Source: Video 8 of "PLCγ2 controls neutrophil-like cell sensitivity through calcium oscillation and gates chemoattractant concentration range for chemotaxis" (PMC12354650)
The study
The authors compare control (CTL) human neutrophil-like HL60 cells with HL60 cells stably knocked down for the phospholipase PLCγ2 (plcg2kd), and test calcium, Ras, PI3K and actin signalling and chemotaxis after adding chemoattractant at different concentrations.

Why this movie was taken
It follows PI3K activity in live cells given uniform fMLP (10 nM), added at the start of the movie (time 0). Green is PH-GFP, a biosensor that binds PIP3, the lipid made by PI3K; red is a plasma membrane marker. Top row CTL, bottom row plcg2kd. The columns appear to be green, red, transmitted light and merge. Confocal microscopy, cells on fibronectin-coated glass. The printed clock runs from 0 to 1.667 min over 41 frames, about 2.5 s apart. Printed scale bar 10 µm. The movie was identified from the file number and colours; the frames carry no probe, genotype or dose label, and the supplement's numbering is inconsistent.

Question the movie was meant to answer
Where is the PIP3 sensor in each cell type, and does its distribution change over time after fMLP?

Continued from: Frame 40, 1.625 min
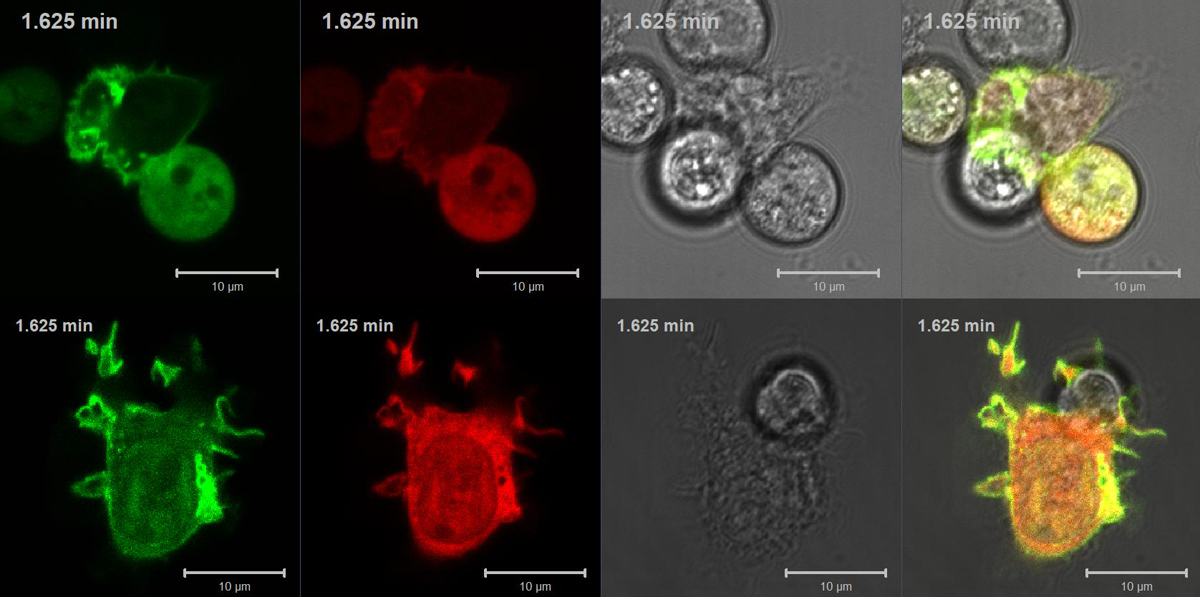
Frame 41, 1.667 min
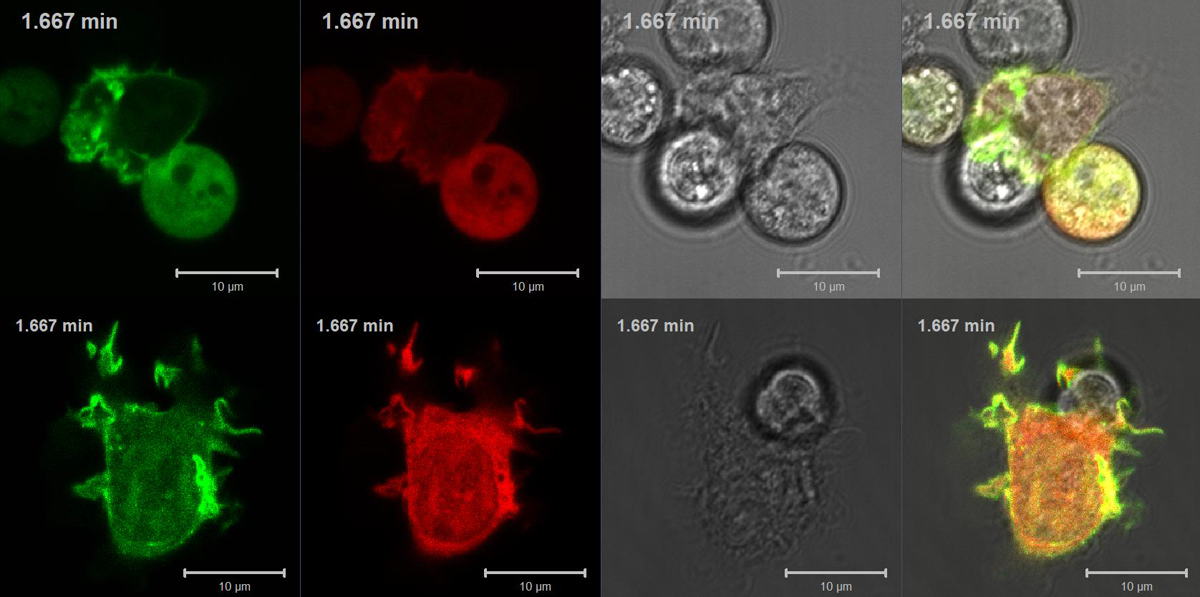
The control cell still holds its PIP3 mainly in the front at the end of the recording, about 1.6 min after the apparent fMLP arrival, though the front keeps losing sensor faster than membrane marker. Inside the lamella, the small ring loses its clear outline and PH-GFP reappears as patches and short folds, while the body stays dark with a thin rim. Ruffle turnover could do this in 2.5 s, but the round cell's dark areas and the unlabelled neighbour also change focus, so I would not call it uptake or new PI3K activity. The round cell never recruited the sensor.

The knockdown cell's left loop collapses into a nearly solid spike and its right-flank ruffle thins, while both upper-side processes persist. Both markers follow these shapes, so membrane folding explains most of the change. Its edges remain sensor-enriched at several sites. PIP3 signalling therefore outlasts the movie in both cells, polarized and slightly waning in one, multipolar and roughly level in the other; one responding cell of each type cannot tie that difference to PLCγ2 loss.

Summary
Neutrophil-like cells sense fMLP through a G-protein-coupled receptor that activates PI3K. The PIP3 it makes recruits PH-GFP and, in neutrophils generally, promotes Rac-driven actin assembly. In the responsive control cell, PH-GFP left the cytosol for an all-round rim, rising from about 0.125 min and clear by 0.167 min. The edge became scalloped by 0.583 min. From about 0.8 min the signal grew strongest on one process, which fanned into a broad front by 1.000 min, while the rear rim lost sensor. PIP3 stayed biased to the front to 1.667 min, with little advance, so the cell polarized without clear crawling. After 1.417 min the front's sensor fell by about a fifth, more than the membrane marker.

The knockdown cell was already ruffled at time zero. Its sensor moved from body to edges more gradually: the body had lost half of what it would lose about 25 s after the apparent stimulus, against about 15 s in the control. The edge-to-body sensor ratio roughly doubled by 1.000 min and then stayed near that level, while the membrane marker's hardly changed. Ruffles, loops and spikes kept replacing one another on several sides, with no dominant front. A round control cell never recruited the sensor, but the membrane marker did not outline it either.

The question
The movie answers this partly. In the responsive control cell, the sensor goes from largely diffuse with a modest rim (0.000 min) to a continuous rim (0.208 and 0.583 min), then to a front (1.000 to 1.667 min) that weakens slightly at the end. In the knockdown cell, it goes from body and ruffles (0.000 min) to several edges (0.417 to 1.667 min), levelling off near 1.000 min. Both distributions therefore change, and neither returns to baseline. Folded membrane brightens both markers locally and the knockdown's marker is partly saturated early, but the flat marker ratio supports a real sensor shift. One responding cell per genotype, focus and field shifts, and uncertain fMLP arrival prevent attributing differences in timing, strength or polarity to PLCγ2.

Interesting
1. The control cell's front formed on a process present at time zero. Pre-existing asymmetry or neighbour contact may bias where uniform fMLP establishes polarity. The location is clear, the cause a guess. Test isolated, unpolarized cells and compare front position with earlier protrusions, with and without actin inhibition.

2. The knockdown cell ruffled, with ring-shaped folds, before the apparent fMLP arrival (about 0.083 min), and more sensor-lined rings followed. HL60 cells lacking the calcium-dependent Ras inhibitor CAPRI also have raised basal Ras and very active protrusions (PMC9630474), so weaker calcium could act this way. However, this cell's sensor was no more edge-enriched than the marker at time zero, so raised basal PIP3 is unproven here, and uptake into rings was not shown. Image many cells before stimulation in three dimensions with fluid-phase dextran, with and without PI3K inhibition, and restore PLCγ2.

3. The round control cell is a doubtful non-responder. Sensor and membrane marker both fill it, and similar bright round bodies sit beside cells in the companion PH-GFP movie. It may be dying or leaky rather than lacking receptor; the cause is unknown. Add a viability dye and a differentiation marker, and score only cells whose membrane marker outlines the membrane.

